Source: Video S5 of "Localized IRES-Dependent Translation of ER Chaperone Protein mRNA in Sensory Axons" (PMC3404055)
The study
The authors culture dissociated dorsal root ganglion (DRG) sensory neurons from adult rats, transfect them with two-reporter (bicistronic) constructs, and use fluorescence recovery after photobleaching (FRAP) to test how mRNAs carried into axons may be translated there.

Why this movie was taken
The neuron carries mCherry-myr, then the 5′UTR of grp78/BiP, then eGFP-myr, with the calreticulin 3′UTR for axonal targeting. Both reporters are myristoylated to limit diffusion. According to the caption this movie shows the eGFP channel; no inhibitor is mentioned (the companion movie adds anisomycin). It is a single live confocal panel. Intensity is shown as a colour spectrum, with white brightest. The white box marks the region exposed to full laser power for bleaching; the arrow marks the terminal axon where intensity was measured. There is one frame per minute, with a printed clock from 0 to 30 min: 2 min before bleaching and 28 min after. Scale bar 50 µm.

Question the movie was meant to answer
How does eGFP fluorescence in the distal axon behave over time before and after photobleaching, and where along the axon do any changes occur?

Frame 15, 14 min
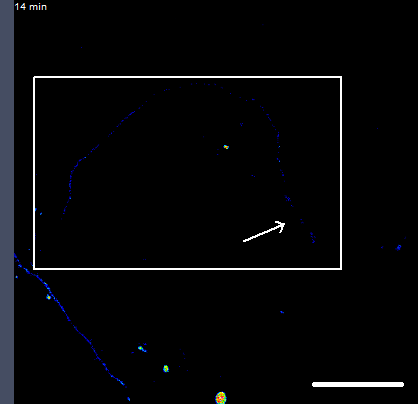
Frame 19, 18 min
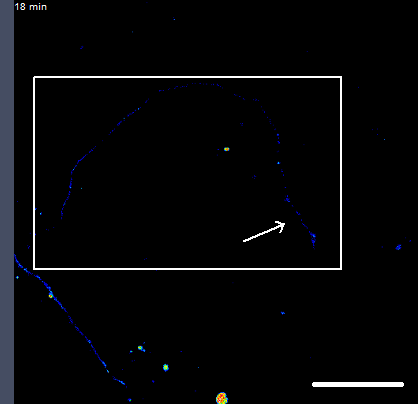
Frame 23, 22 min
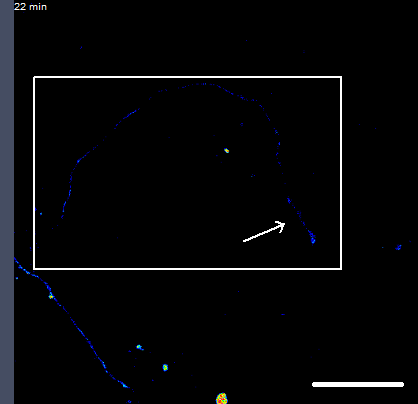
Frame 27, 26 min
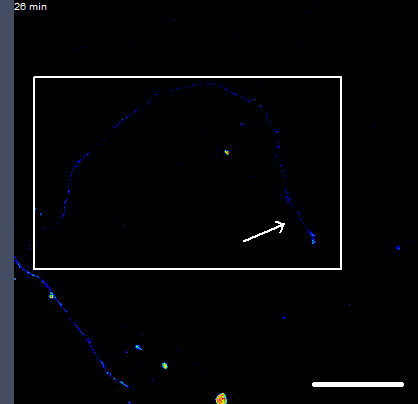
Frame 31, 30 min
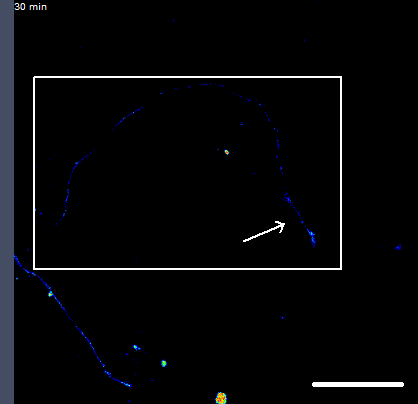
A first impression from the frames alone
The terminal starts recovering late and abruptly, as a second site cut off from the proximal one. Frames: the tip stays near a tenth of its earlier eGFP-myr until 14 min, roughly doubles at 15 min, reaches about a third by 18 min and nearly three fifths by 30 min. The long stretch between it and the proximal limb reaches only about a fifth. The unbleached axon and off-axon particle show no matching step. Knowledge: a membrane-anchored protein should not diffuse over 200 µm in this time, and eGFP maturation delays the appearance of new protein. Inference: a lag followed by a fast local gain fits delayed maturation of locally made eGFP, a burst of translation from one or a few mRNA granules, or arrival and capture of a membrane carrier. The step looks sharper than first-order maturation of steadily made protein would give.

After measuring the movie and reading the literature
Axon tip recovers more, later, but not abruptly
In this one bleached sensory axon the tip regained about half its fluorescence while the stretch behind it regained about a sixth, and the tip's gain came later; but its near-dark start is exaggerated by a display that paints dim pixels black, and the supposed sudden step is no larger than the ordinary scatter.

The abrupt late start fails its test. It is seen in 0 of 6 movies. In the main movie the tip gains lit pixels from 3 min. The doubling at 15 min follows a dip at 14 min, similar jumps come at 21 and 24 min, and the largest jump is ordinary for the scatter (P=0.93; P=0.05 at that exact frame).

What is seen in this one axon is recovery at both ends. The tip reaches 0.52 of its earlier signal and the limb near the unbleached axon 0.48, while bulge, shaft and arch between them reach 0.15-0.16. The bulge began brighter than the tip and ended dimmer, so this is not a threshold effect. The tip is also relatively late: its 6-12 min signal is 0.15 of its 24-30 min signal, against 0.29-0.59 elsewhere, except the adjoining distal shaft at 0.10.

How late is uncertain, because the movie uses a 16-step colour table whose lowest step is black. A linear recovery passed through it can mimic the near-dark first ten minutes (rms 0.036), though only in one of nine settings tried. The same floor acts on the other segments, which nonetheless look less delayed; after correction the tip still prefers a straight or slightly accelerating course where mid-shaft and proximal limb decelerate. The display therefore explains the silence but not all of the lateness. The paper's mean over at least six axons, terminal 50 µm, rises at once (Fig. 5D), which speaks against a general lag.

Elsewhere the result is mixed. Counting this axon, 2 of 5 no-drug tips clearly beat their immediate neighbour; one does worse (0.17 vs 0.28), one moved into its region, one has no measured neighbour. Back-loaded timing appears in 3 of 5 (0.15, 0.24, 0.30) and not in two (0.48, 0.58); a segment that is not a tip, S1's neck, has 0.24 too, so late timing is not special to tips. With anisomycin 0 of 3 tips recover, but S6's bulge emerges late, to 0.11, and these movies had a longer bleach gap.

The cause is untested. Local synthesis, capture of new membrane at the growth cone, and compaction of the splayed tip all remain; a fast-recovering off-axon particle warns that not all recovery is synthesis. Growth-cone recovery that needs synthesis is known (PMC13440112). What is left is a tip-versus-shaft difference in one axon, to be tested in raw intensities from many.

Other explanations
1. Translation burst from one or few mRNA granules, about 5%. For: P=0.05 at the named frame. Against: ordinary largest jump, other similar jumps, gain goes on for 15 min. Needs nascent-peptide imaging; cannot be run here.
2. eGFP maturation delay as the reason for lateness, about 15%. For: fits displayed tip and distal shaft, half-times 4.0 and 7.5 min. Against: bulge, arch and shaft carry the same eGFP and show no such delay in the fit.
3. Carrier transport and capture at the tip as a contributor to preference or lateness, about 30%. For: membrane is added mainly at growth cones (PMC3337222); a transit delay would be natural. Against: no packet in the kymograph, though 1 min sampling and the floor could hide it. Needs a transport blocker; cannot be run.
4. Focus or shape change as contributor, about 25%. For: splayed tip of 115-121 lit pixels becomes compact, 60-70; compaction lifts pixels above the floor; debris drifts about 5 px. Against: tip centroid steady within about 3 px; the adjoining distal shaft is late too. No z-stack or membrane dye exists.
5. Recovery without synthesis (reversible bleaching, exchange). For: an off-axon particle in the box goes 0.21 to 0.49 in 2 min and 0.75 by 30 min. Against: that course is fast then flat.
6. Pure display artefact for both lag and lateness, about 25%. For: linear fit above. Against: regional differences in a check.

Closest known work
PMC13440112 (opened) is nearest apart from the source: myr-Dendra FRAP in hippocampal growth cones, recovery at 20 and 40 min, dependent on 3'UTR and blocked by anisomycin. Same: membrane-tethered reporter, synthesis-dependent recovery at the terminal. Differs: neuron, reporter, two time points, no profile along the shaft. Left as new: a per-minute tip-versus-shaft comparison in one axon.
PMC3404055 (source, opened): same axon, terminal mean only.
PMC5428787 (opened): single-molecule beta-actin synthesis in Xenopus retinal growth cones, sporadic without cue, burst after Netrin-1; different cue, mRNA and scale.
PMC3337222 (opened): new membrane is added mainly at the growth cone; supports capture, not a synthesis FRAP study.
PMC6105716, PMC5291088, PMC7277458: found, not opened, not used as evidence.

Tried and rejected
My earlier draft called the whole lag a display artefact; running the floor simulation on every region went against that, and the claim is narrowed. First colour decode as a continuous rainbow was replaced by the 16-step table; curve shapes hardly changed. First path trace followed the white box and was discarded, redone in a check. Dividing by the unbleached axon did not yield a step. That axon falls to about 0.7 and fluctuates by 0.117 log SD between frames, so single-minute changes are weak evidence. Anisomycin clocks skip minutes at the bleach (frame 3 reads 4, 3, 4 min in S6, S4, S2): the gap is longer than without drug, so these are imperfect controls. Not possible here: raw or z-stack intensity, transport block, nascent-peptide imaging.

